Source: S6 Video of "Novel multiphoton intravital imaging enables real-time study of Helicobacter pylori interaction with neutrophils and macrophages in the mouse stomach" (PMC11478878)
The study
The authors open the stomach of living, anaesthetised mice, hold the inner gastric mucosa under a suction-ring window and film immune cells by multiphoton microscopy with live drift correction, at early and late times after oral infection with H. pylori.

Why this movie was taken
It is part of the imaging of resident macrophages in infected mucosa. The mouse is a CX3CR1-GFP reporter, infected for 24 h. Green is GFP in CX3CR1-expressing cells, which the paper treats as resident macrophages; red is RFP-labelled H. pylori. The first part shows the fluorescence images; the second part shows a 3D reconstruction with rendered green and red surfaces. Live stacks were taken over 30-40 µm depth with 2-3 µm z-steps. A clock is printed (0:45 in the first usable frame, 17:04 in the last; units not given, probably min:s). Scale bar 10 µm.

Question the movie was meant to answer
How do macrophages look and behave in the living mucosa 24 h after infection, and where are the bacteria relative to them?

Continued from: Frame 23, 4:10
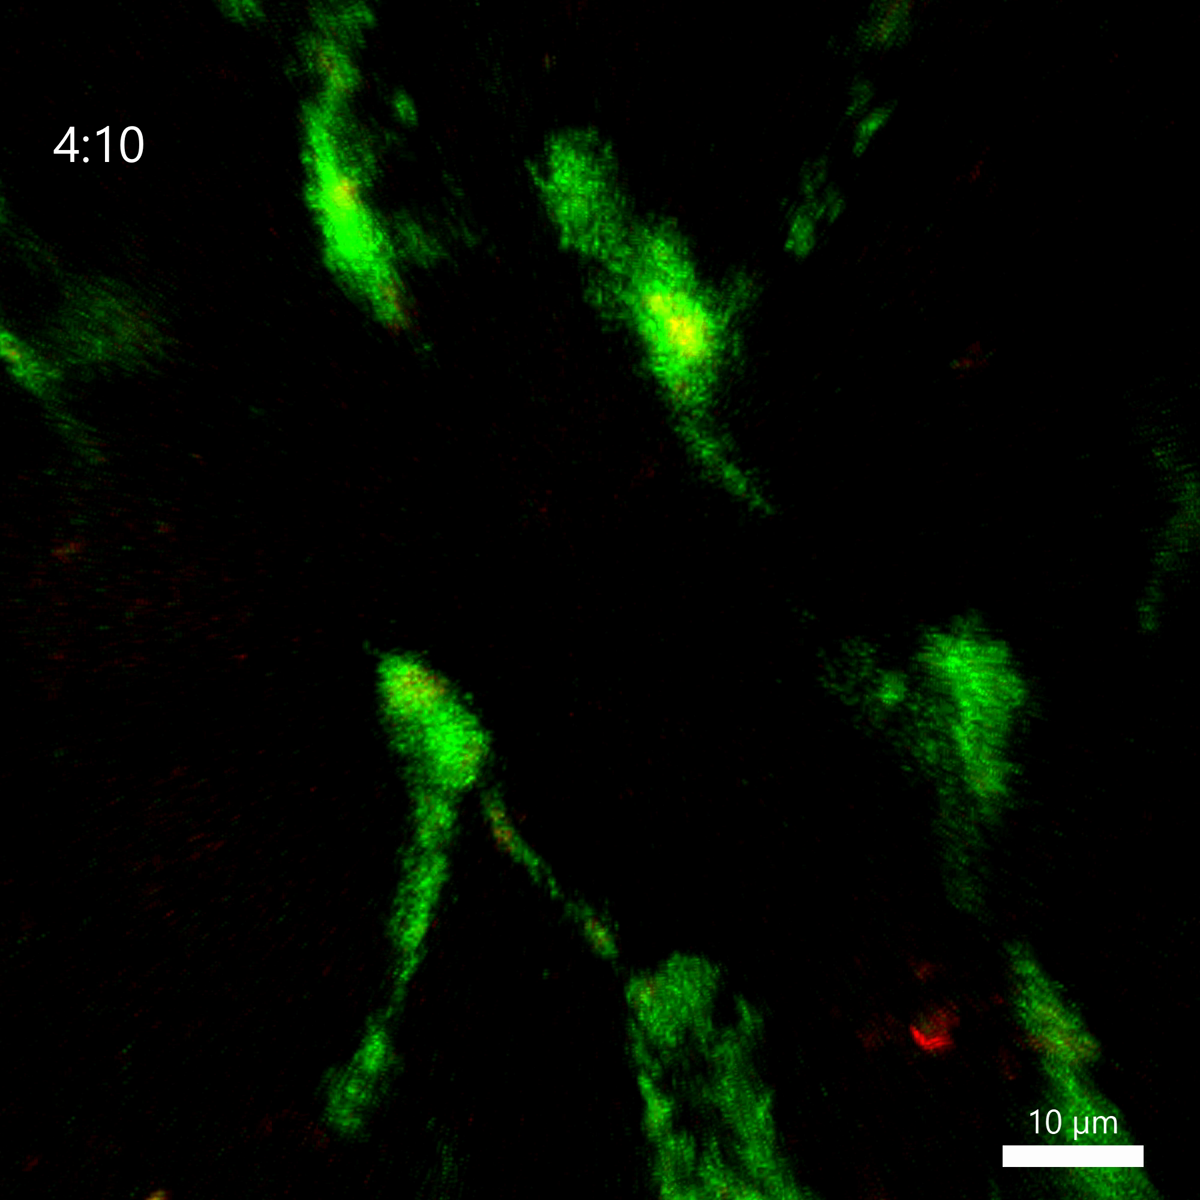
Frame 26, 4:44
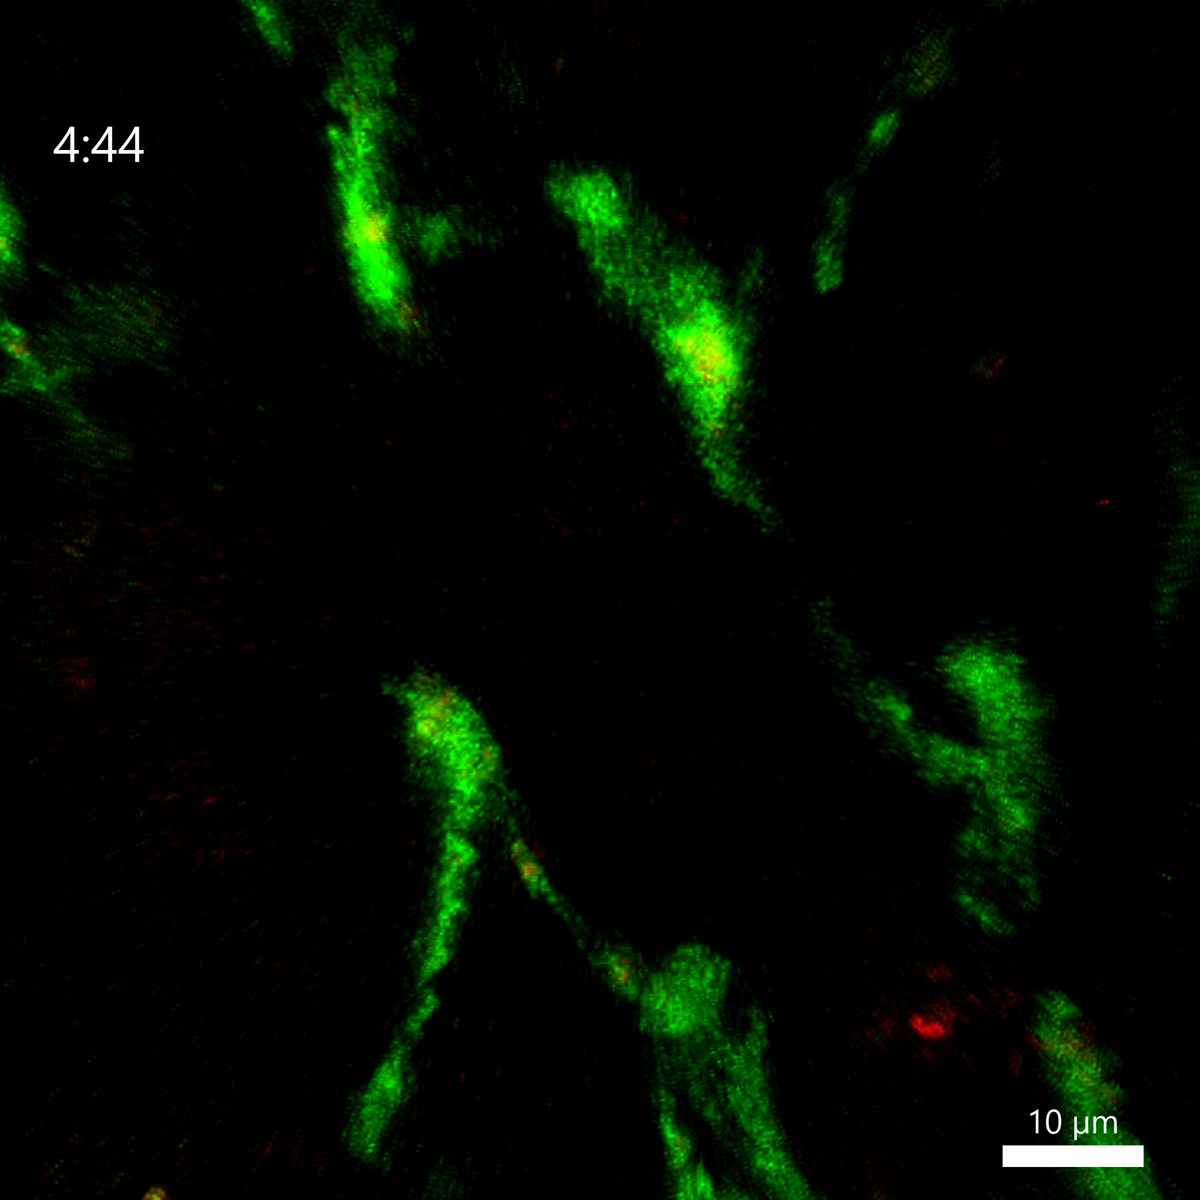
The macrophages stay anchored, but two of them now show more of their branches. In the one image update of this interval, most bodies shift together by about 2–3 µm, again as passive tissue movement. The two-pronged cell's short arm moves with its body while its neighbour's rounded top barely does, so the 2 µm gap closes to within about 1 µm. True contact is possible, but tissue shift or overlap is likelier than arm growth, because the neighbour's outline also changes with the new depth.

The triangular macrophage becomes Y-shaped, its side branch now continuous for over 15 µm. Fragments of this branch were already visible, so it has probably come into focus.

The free bacterium-sized RFP object hardly moves while nearby macrophages shift, weakening the earlier idea that it is tightly held in the same tissue; it may sit in looser mucus or a gland lumen. It remains about 5–6 µm from the nearest macrophage, with no sign of engulfment.

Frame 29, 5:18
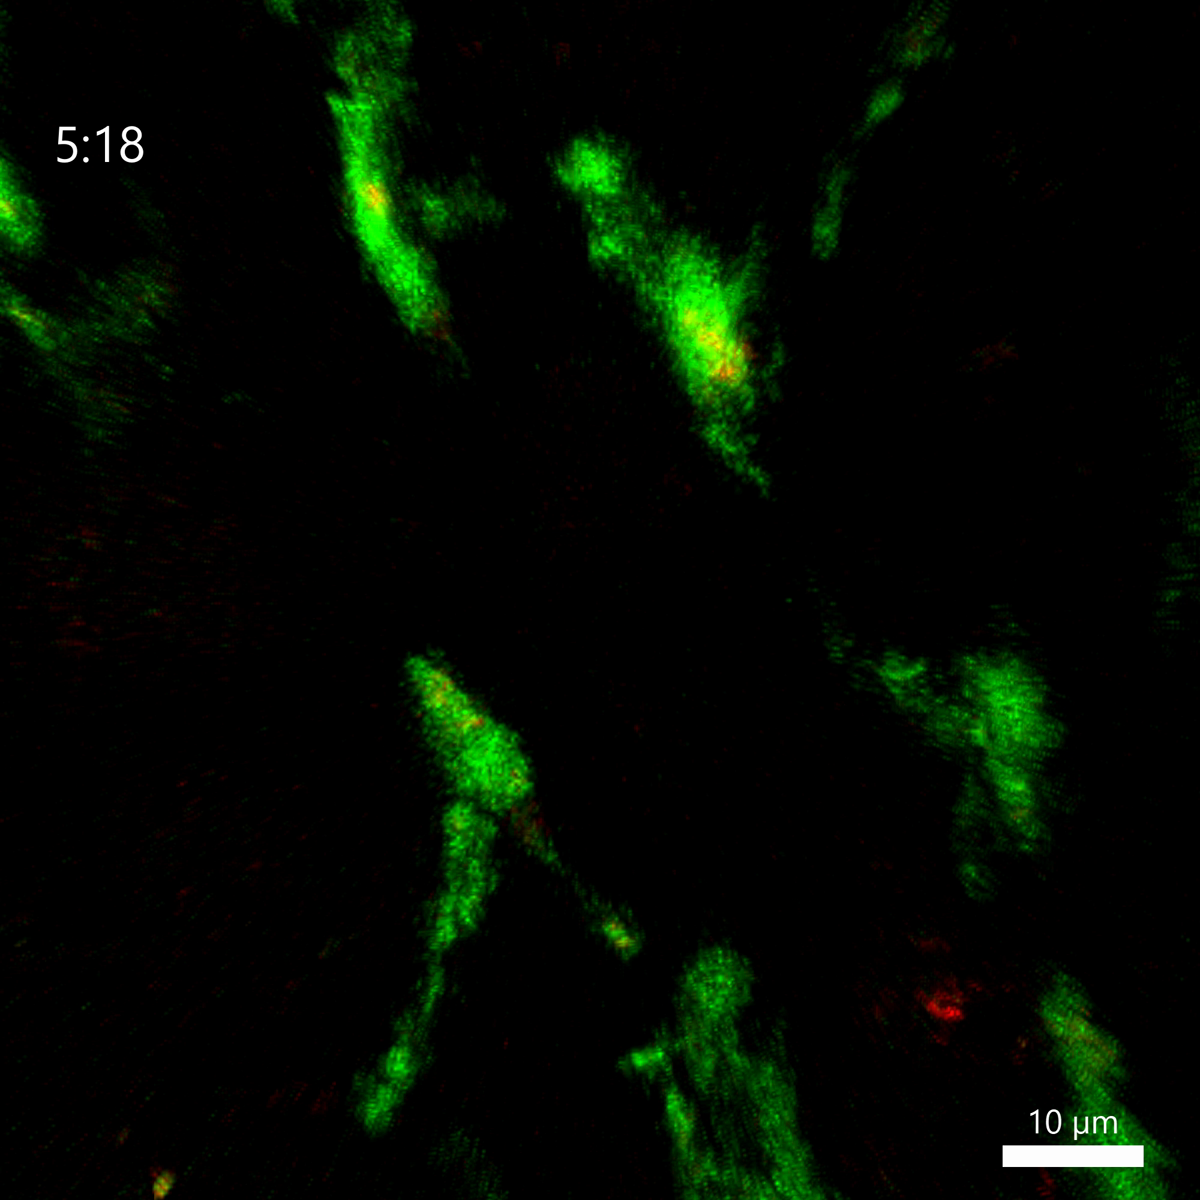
The macrophages still hold their sites, and the near-contact between two of them has come apart. In one image update, most bodies again move together by about 2–2.5 µm. The two-pronged cell's short arm moves with them, but its neighbour's rounded top shifts mainly sideways, so the gap reopens to about 4 µm. This argues against a firm junction and fits uneven tissue movement or a change of depth, although brief touching cannot be excluded.

The two-pronged cell's body now slants toward its short arm, and the gland-edge macrophage reaches about 3 µm farther from its bright spot. Both could be shape changes, but other outlines alter simultaneously. The strongest RFP-channel overlap returns toward its macrophage's edge, so the earlier inward shift was not lasting transport.

The free RFP object becomes dimmer and less compact, probably from defocus or reorientation. It moves about 2 µm, roughly with the tissue, weakening the suggestion that it lies in looser mucus or a lumen. It stays about 6 µm from the nearest macrophage, without visible engagement.

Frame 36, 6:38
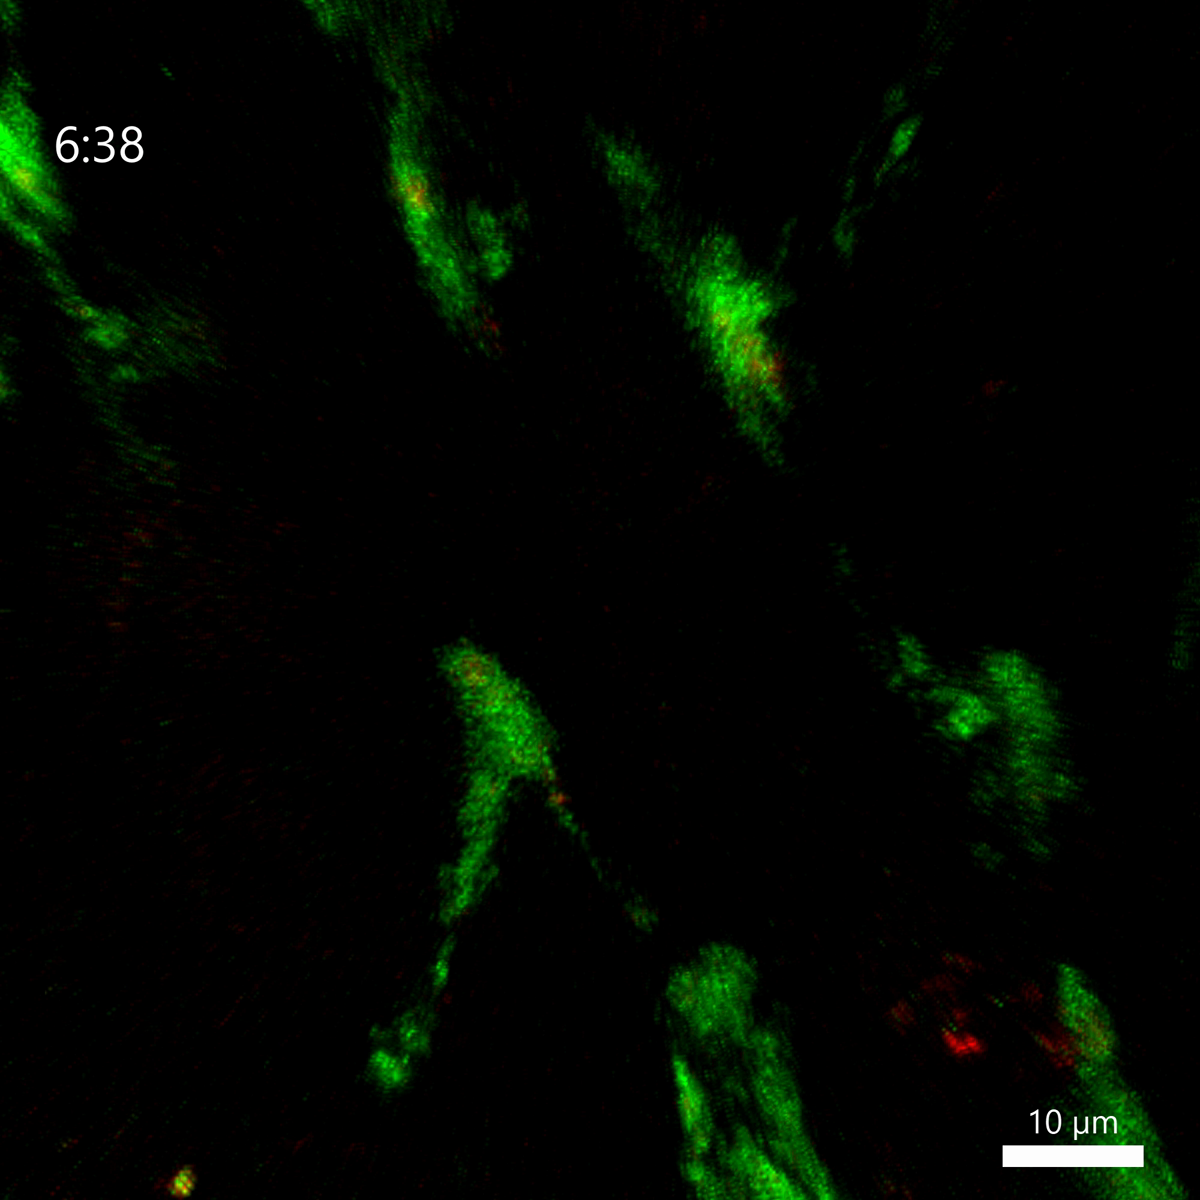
The macrophages remain anchored, but much of their GFP signal drops at 6:38, to about two-thirds across the field. The gland-edge macrophage and its neighbour fall to about half, the two-pronged cell's short arm thins to a broken strand, yet a macrophage at the field's edge brightens and shows more body and processes. This mixed gain and loss favours tissue tilting or moving through the imaged depth over coordinated retraction or simple bleaching. Upper bodies also shift about 2–3.5 µm and lower ones about 1.5–3 µm in a somewhat different direction, as if the tissue deformed.

The macrophage nearest the free RFP object has a clearer RFP-channel patch against its edge. Fainter signal has overlapped this cell since the start, so the patch need not be a new arrival; it could be bacteria at the surface, ingested material or autofluorescent lysosomes brought into view. The brighter object stays about 6 µm away, and no process bridges the gap.

Weaker RFP fragments surround that object over roughly 10 µm. They were present, fainter, in earlier images, so a small cluster, debris or autofluorescent material remains possible.

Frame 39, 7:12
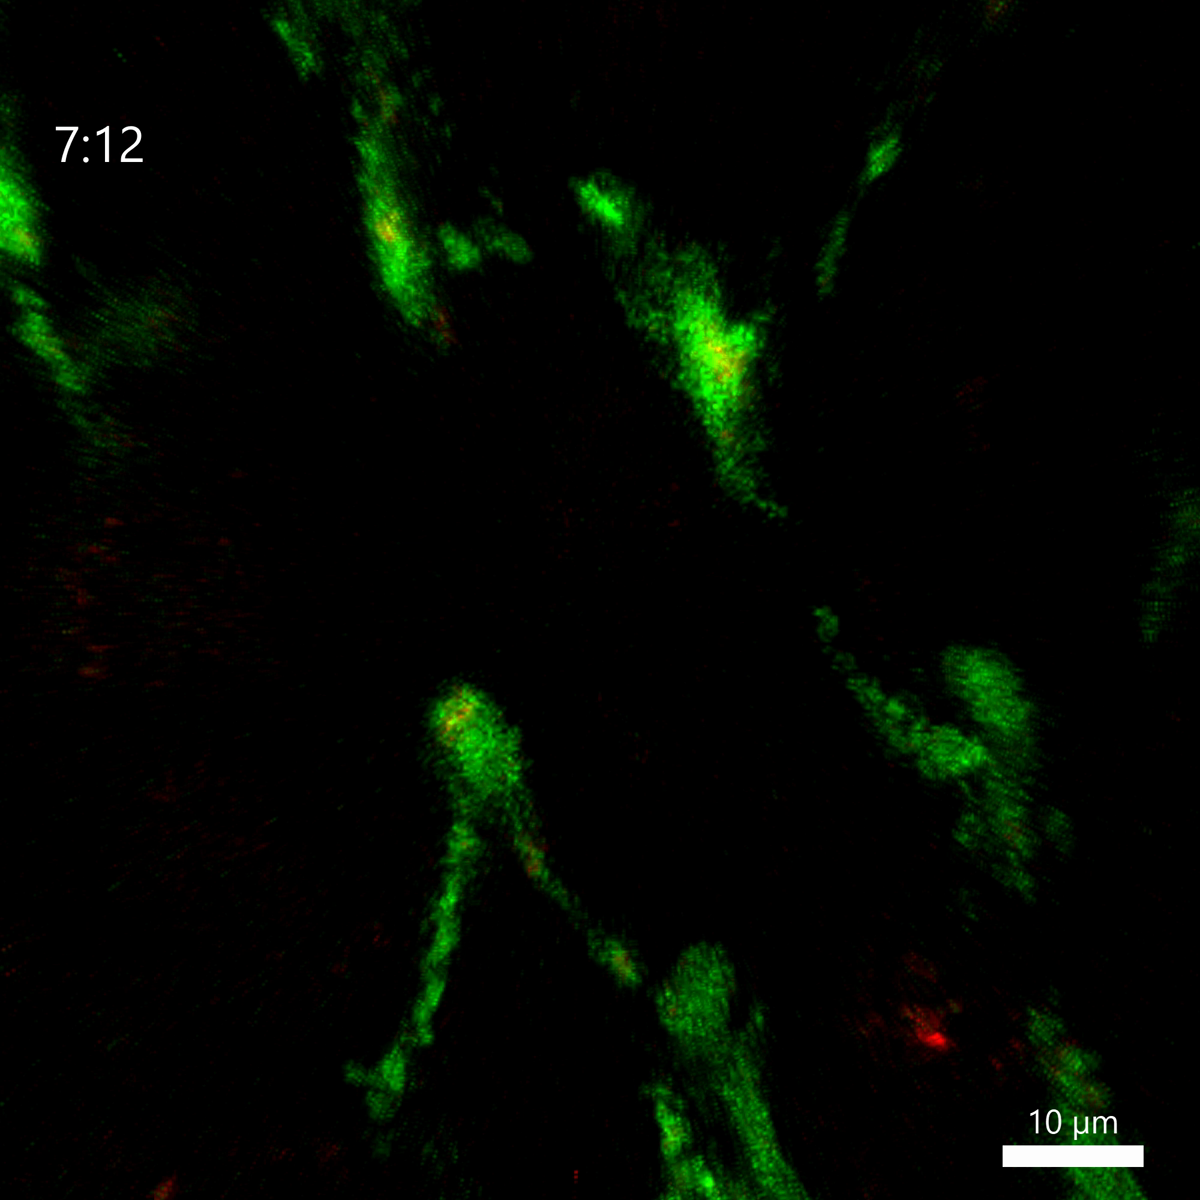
The macrophages stay anchored, and the branches that had faded are visible again, so they had not been withdrawn. In one image update, most bodies move together by about 3 µm. The two-pronged cell's short arm fills in from a broken strand to a nearly continuous process, and the Y-shaped cell's side branch reappears over more than 10 µm. Recovery in several cells at once fits tissue passing through the imaged depth better than coordinated regrowth.

The short arm again ends within 1–2 µm of its neighbour, whose top moves less than the arm. Uneven tissue movement probably opens and closes this gap, though brief contact remains possible.

The RFP-channel patch bordering the macrophage near the free bacterial object breaks up into faint fragments, with weak signal overlapping the cell. That overlap was already there in the first images, so it is no sign of fresh uptake, and the nearby fragments rearrange at the same time, as a depth change would produce. The brighter object remains about 6–7 µm away, and no process engulfs it.

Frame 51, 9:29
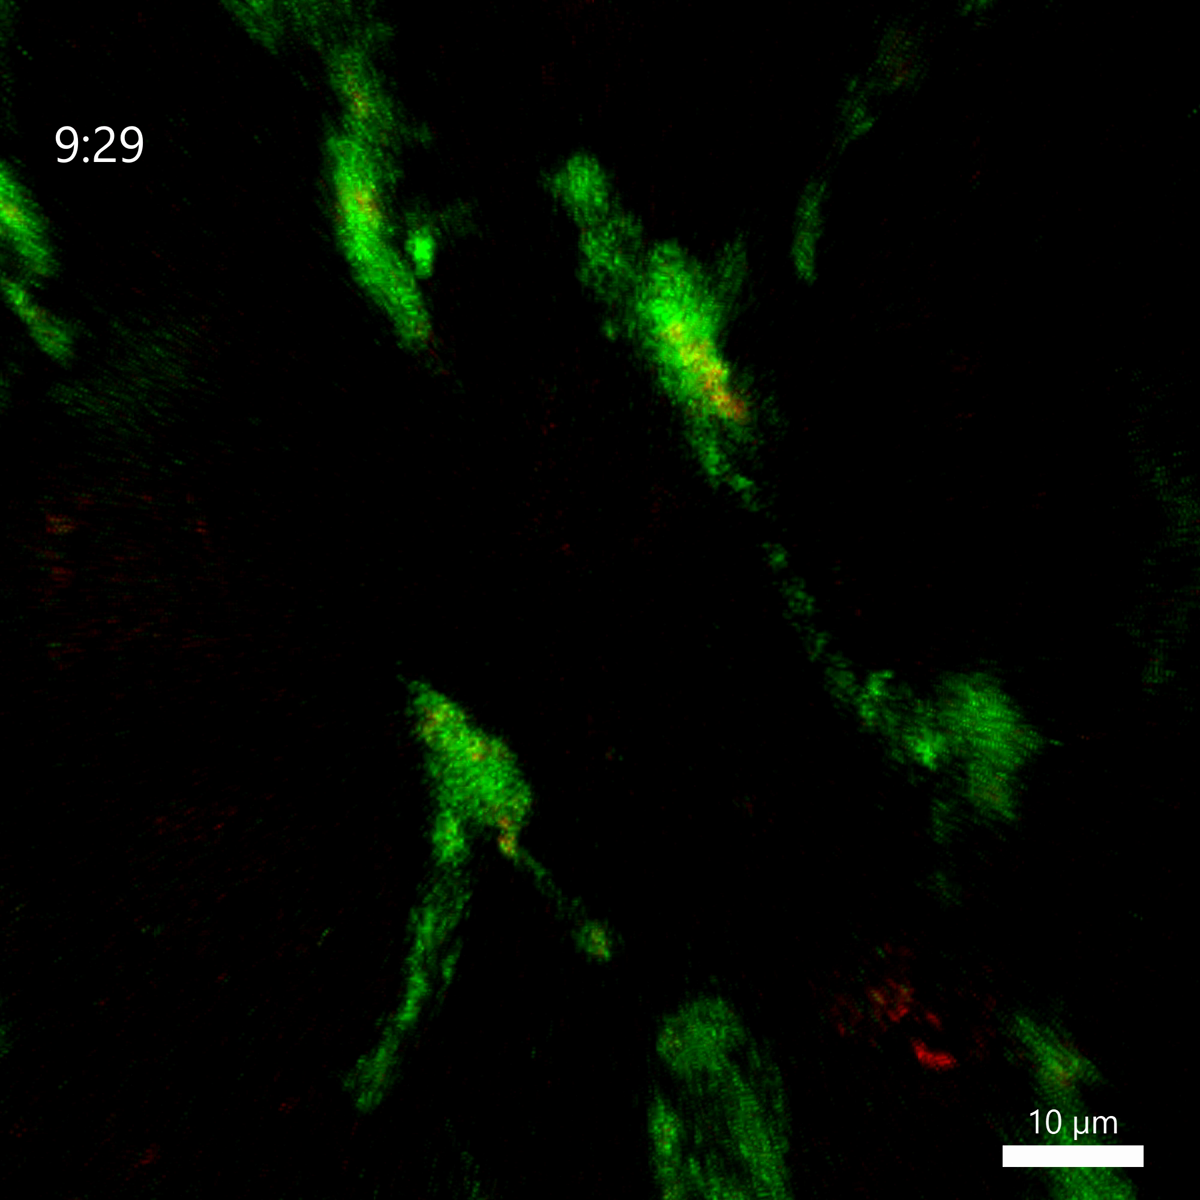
The macrophages stay anchored, and some of their changing outlines now vary together in a way that points to tissue movement. When the two-pronged cell's short arm nears its neighbour (7:12, 8:20), the strongest RFP-channel overlap lies toward its macrophage's body centre; when the gap opens to about 3–5 µm (7:46, 8:55, 9:29), it lies farther out. Separate cells changing together suggests tissue moving through the imaged depth rather than vesicle transport or contact being made and broken. The link is loose, since at 4:44 the gap was closed with the overlap off-centre, and at 6:04 the reverse. Images 34 s apart cannot tell breathing from slower gut contractions.

The Y-shaped cell's side branch nearly disappears by 8:20, then returns as a beaded strand about 17 µm long, ending about 4 µm from the tail of the macrophage with that overlap. Extension is possible, but refocusing is likelier. The gland-edge macrophage's side branch stays condensed into a bright knob at 8:55 and 9:29, a better candidate for partial retraction, though unproven.

The bright RFP object and its surrounding fragments remain; the nearest macrophage, about 5–6 µm from that object, still shows no engulfment.

